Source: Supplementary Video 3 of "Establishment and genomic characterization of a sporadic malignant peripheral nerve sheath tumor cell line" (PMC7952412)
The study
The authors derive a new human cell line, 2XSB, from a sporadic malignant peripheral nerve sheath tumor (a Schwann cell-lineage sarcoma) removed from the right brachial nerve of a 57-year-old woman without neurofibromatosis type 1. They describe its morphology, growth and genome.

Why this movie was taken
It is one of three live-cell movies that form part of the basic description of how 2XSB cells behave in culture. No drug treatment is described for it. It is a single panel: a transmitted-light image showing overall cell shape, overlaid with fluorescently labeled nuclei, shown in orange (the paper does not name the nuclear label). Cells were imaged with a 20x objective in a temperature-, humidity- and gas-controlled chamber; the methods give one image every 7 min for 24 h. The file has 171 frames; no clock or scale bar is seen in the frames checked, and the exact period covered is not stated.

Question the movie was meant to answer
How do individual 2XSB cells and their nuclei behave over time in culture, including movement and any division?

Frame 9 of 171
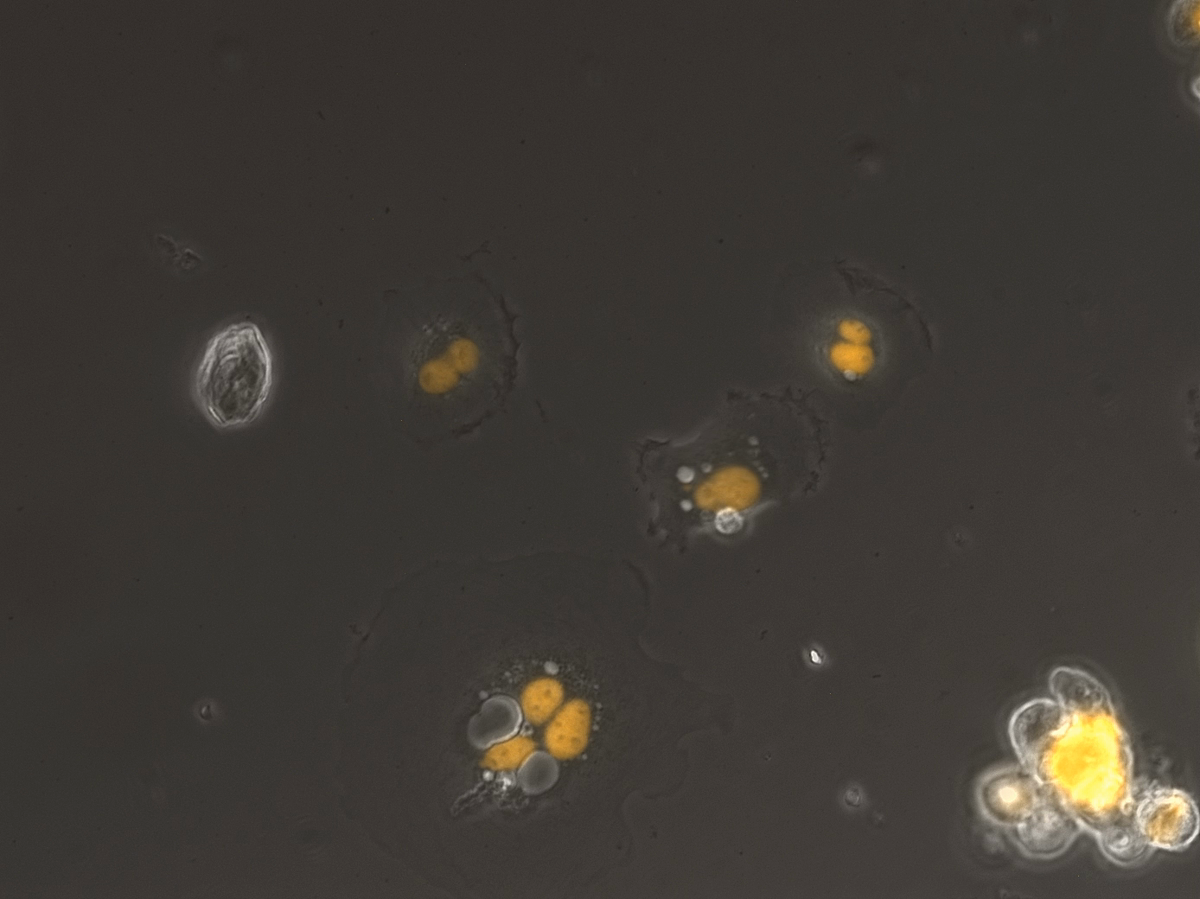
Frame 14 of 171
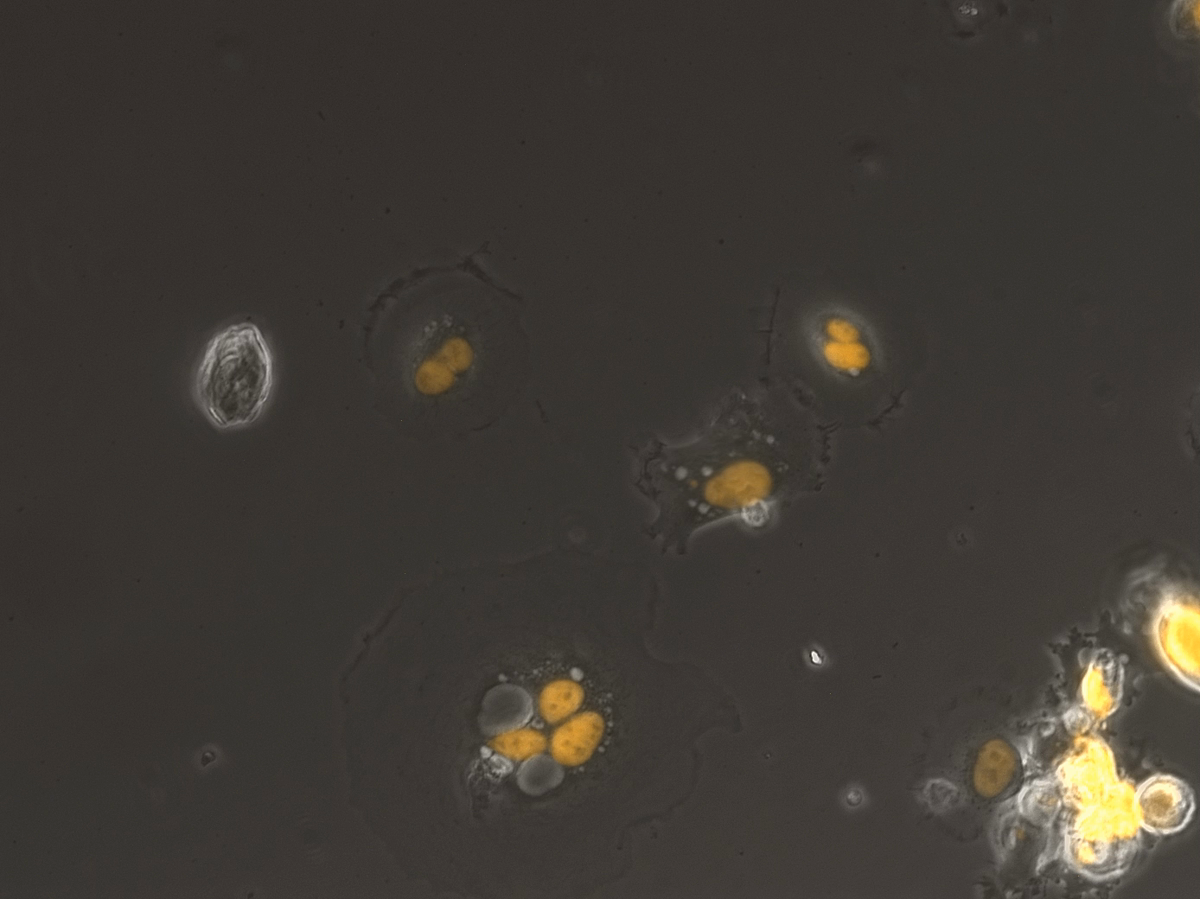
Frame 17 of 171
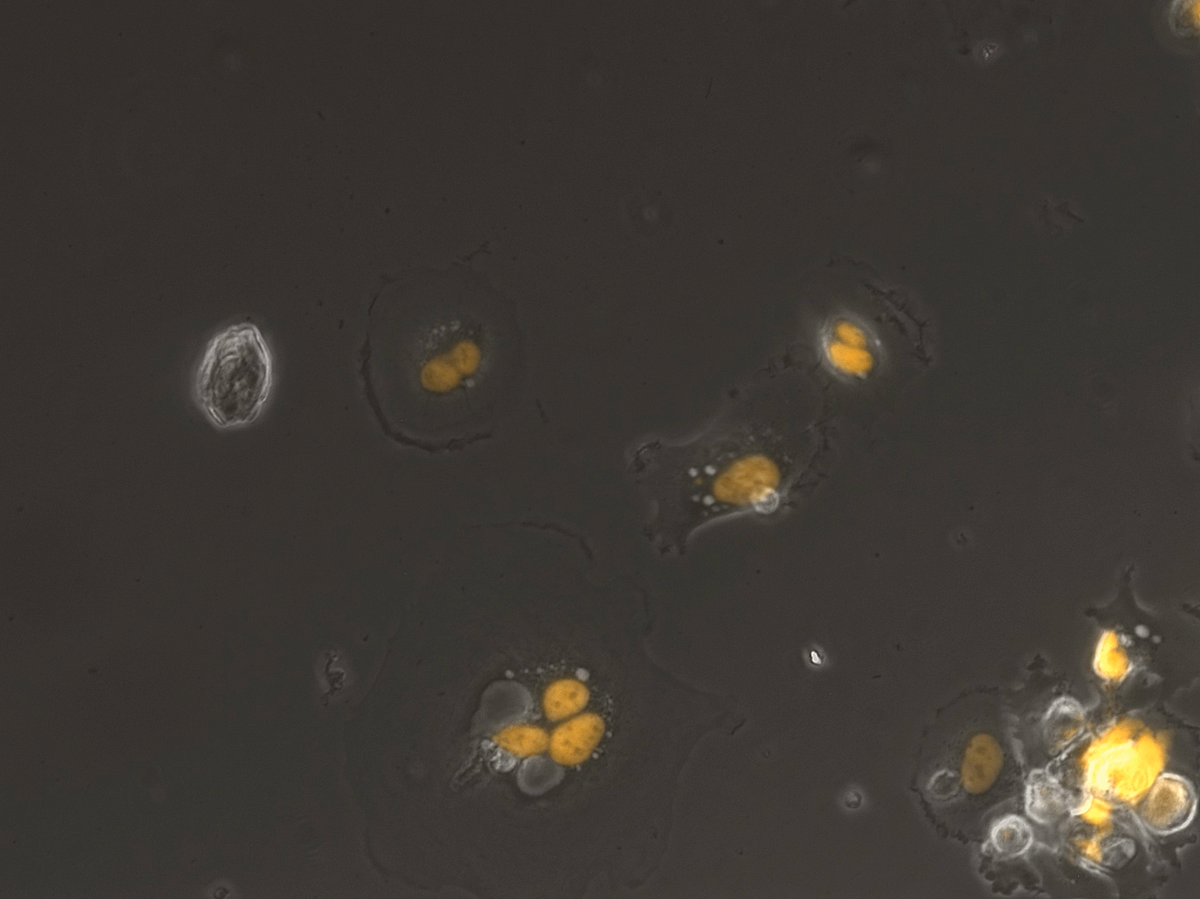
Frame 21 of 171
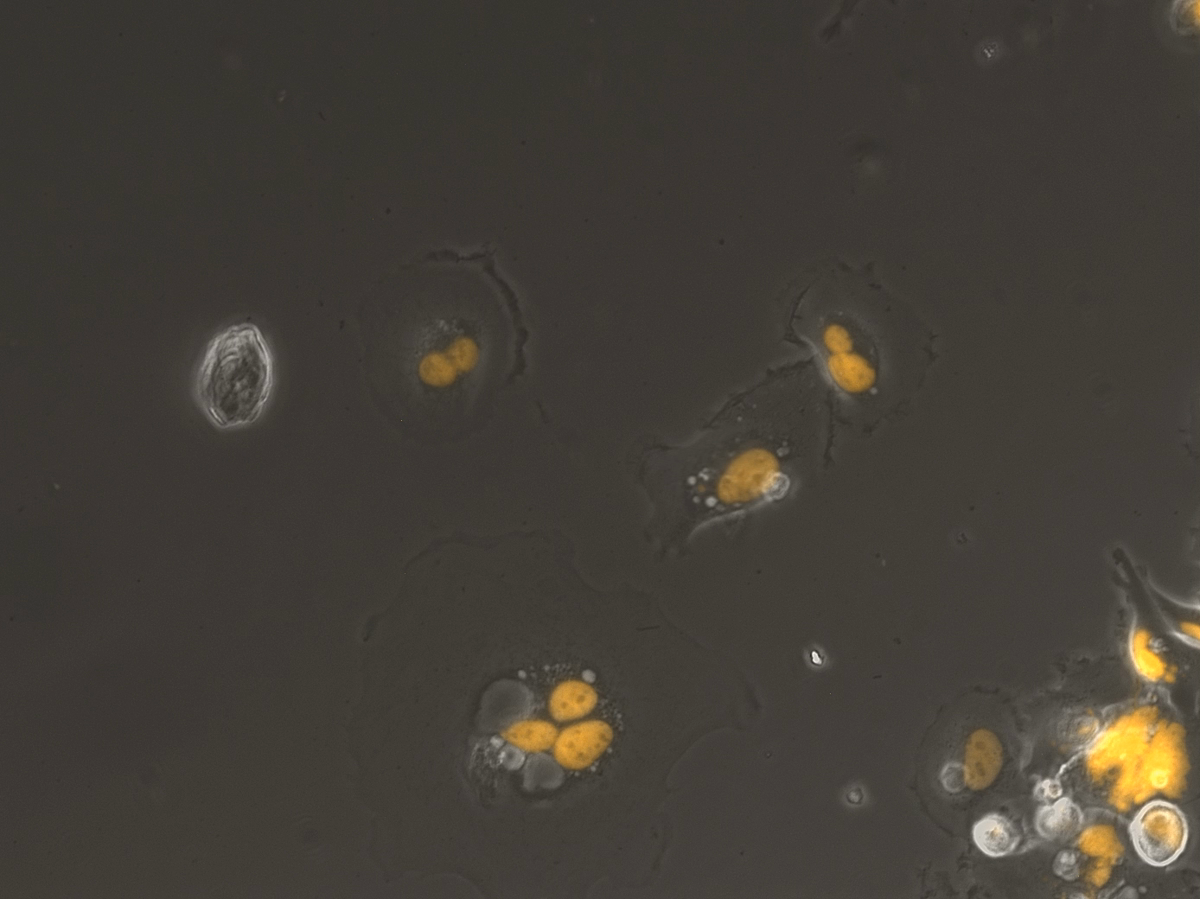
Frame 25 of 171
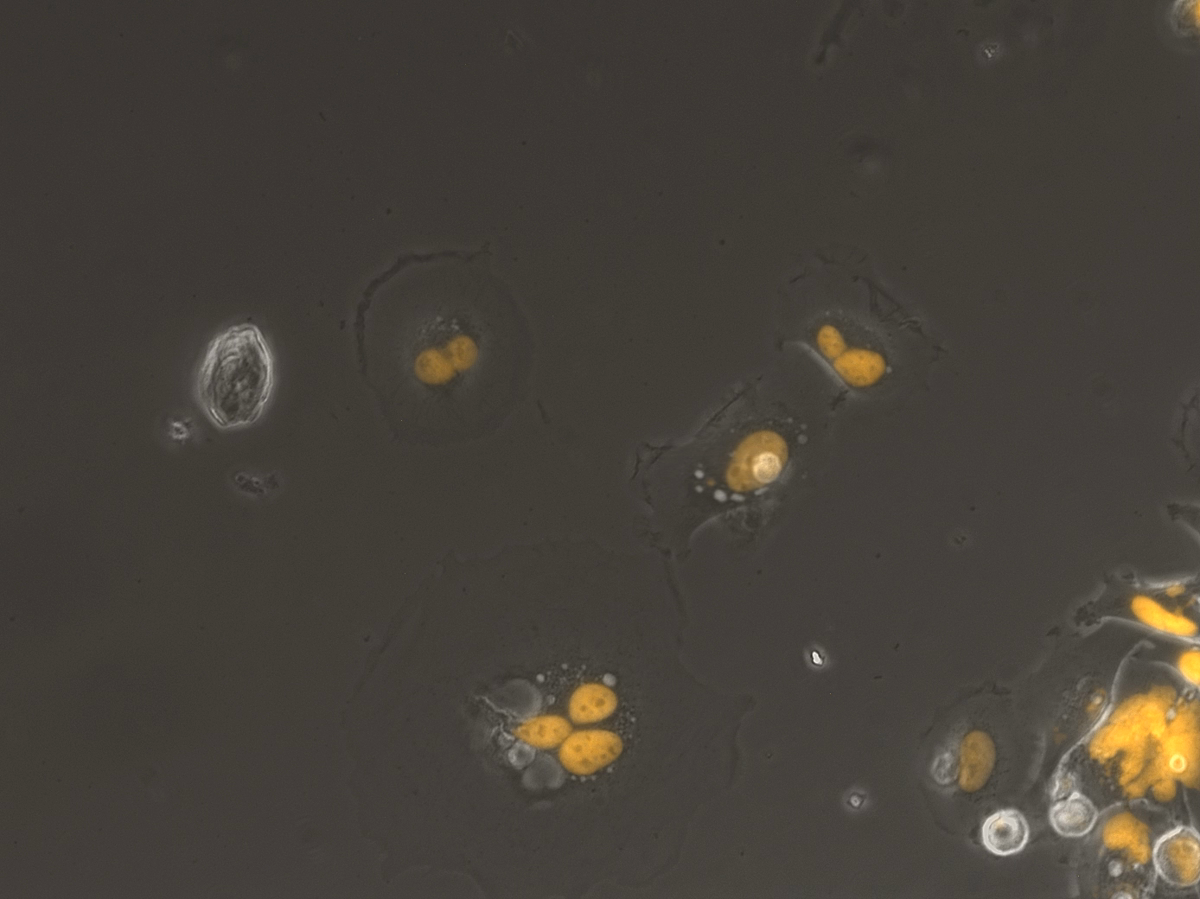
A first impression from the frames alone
Giant cell blebs, splits its label into at least three very unequal parts and respreads as one many-lobed cell. The smooth sphere blebs at frame 9, its label stretches at frame 10, a labeled lobe separates through a neck by frame 17, and the main mass flattens into a many-lobed nucleus by frames 20 to 25. The notes measured roughly 13, 71 and 16% of labeled area. Death is unlikely because the parts spread. Multipolar mitosis with mostly failed cytokinesis would give a lobed main nucleus and small progeny. Budding-like depolyploidization of a polyploid giant tumor cell is more speculative. Dispersal of a cell clump would also fit, because no chromosome segregation is resolved.

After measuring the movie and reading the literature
Giant tumor cell divides very unequally
One rounded giant tumor cell separates into one huge cell with a many-lobed nucleus and two smaller labelled parts, beside at least two small cell bodies with almost no nuclear label that keep crawling for hours; the paper already notes that this cell divides into multiple cells.

The event is real, and it is one cell in one of three movies. At the lower right of Supplementary Video 3 a smooth giant sphere blebs at frames 8-9, stretches its label at frame 10, pinches off an upper labelled lobe by frames 12-17 and a lower one by frame 18, and flattens by frames 19-25 into a giant cell whose nucleus has many petals. Thin strands of label link the upper lobe to the main mass while they part. Label then divides roughly 72% main, 14% upper, 12% lower and 1-2% specks, close to the first reader's figures. These shares are approximate: the red channel is partly saturated and summed label rises as the cell flattens.

Two details need correcting. The small round cells touching the sphere are there in frame 1; the left one spreads to show an ordinary interphase nucleus. They are neighbours. And the upper lobe leaves the field at frames 23-28, while the long bright nucleus seen afterwards comes in from the right, near a second rounded giant.

One thing was missed. At least two small bright cell bodies beside the giant carry only specks of label, a few percent of a neighbour's nucleus. By peak height the specks exceed debris and background; by summed label the margin is small. Such bodies round, bleb, spread and crawl until at least frame 76, about seven hours at the stated interval. That they came from the giant is inferred, because their birth is hidden in a cluster.

The best explanation is exit from an abnormal, probably multipolar mitosis with incomplete separation of chromatin and partial cytokinesis. One ordinary mitosis in Video 1 shows the same blebbing and respreading, about twice as fast. But the giant was already round at the start, and no plate or spindle is resolved, so mitosis and multipolarity are untested. A dispersing clump is less likely, since label is bridged and most stays in one nucleus. Death is very unlikely. No other giant divides in the sampled frames of Videos 1 and 2.

The source paper already states that a large multinucleated cell in the lower right corner of this video divides into multiple cells. Fig. 2 and the supplement add no analysis of it; Fig. 5 was not opened. Elsewhere, unequal multipolar mitoses (PMC2289843), restitution mitosis leaving giant lobed nuclei (PMC9957731) and drastic chromosome loss (PMC13267767) are known. What remains is a small, single-event addition: an approximate partition and label-poor crawling bodies.

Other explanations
1. Opening of a cell clump or cell-in-cell structure, about 14%. For: two separate cells do cling to the sphere, and the small bodies emerge inside a crowded cluster. Against: no internal membranes seen in the sphere (but it is out of focus); label is stretched and bridged; about 72% stays in one lobed mass.
2. Respreading of a rounded interphase giant with already lobed or multiple nuclei, including amitotic budding, about 10%. For: no condensed chromosomes resolved. Against: two label masses separate, with strands. Budding cannot be told from this and nothing specifically favours it.
3. Apoptosis, about 1%. Against: the main mass and the label-poor bodies spread and persist for hours.
For the label-poor bodies alone: cytoplasts or fragments of other cells remain possible.

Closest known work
Nearest: PMC7952412 (opened), which reports this very event as a division into multiple cells. Left as new: only the approximate partition (72/14/12/2), the retained lobed giant, and the label-poor crawling bodies, all from one event.
PMC2289843 (opened, passages): multipolar cancer mitoses give highly variable DNA content (18-46% per pole in tripolar, 16-34% in tetrapolar) and frequent nullisomies. Same kind; the split here looks more extreme.
PMC9957731 (opened, passages): live imaging of polyploid giant cancer cells; restitution multipolar endomitosis leaves giant pleomorphic nuclei and micronuclei. Close match to the main nucleus; there the spindle was labelled.
PMC13267767 (opened, passages): after genome doubling, unequal multipolar segregation gives daughters with drastic chromosome loss that die. No crawling label-poor bodies in passages read.
PMC2669054 (opened, passages): myxofibrosarcoma, multinucleation by failed cytokinesis.
PMC6721694 and PMC13325660 (opened, passages): multipolar division of polyploid cells; viable multipolar mitosis with cytokinesis failure.
PMC12341899 (opened, passages): enucleated amoebae still migrate. PMC7500557 (abstract only) cites migration without a nucleus.

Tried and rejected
R-B summed label for the giant: R too saturated, so G-B was used. Label conservation before and after: not possible, rounded stage saturated; total rises on flattening. In the Video 1 mitosis, unsaturated by eye, summed label still falls from 154k to 120k between metaphase and flat daughters, so label sums carry at least a 20% uncertainty. Converting label-poor bodies to chromosome numbers: background and compression scatter too large. Long bright nucleus as the budded lobe: rejected by tracking. Two small attached cells as progeny: rejected, separate in frame 1. Halo artefact as cause of the specks: disfavoured by peak height in debris controls, not by summed values.

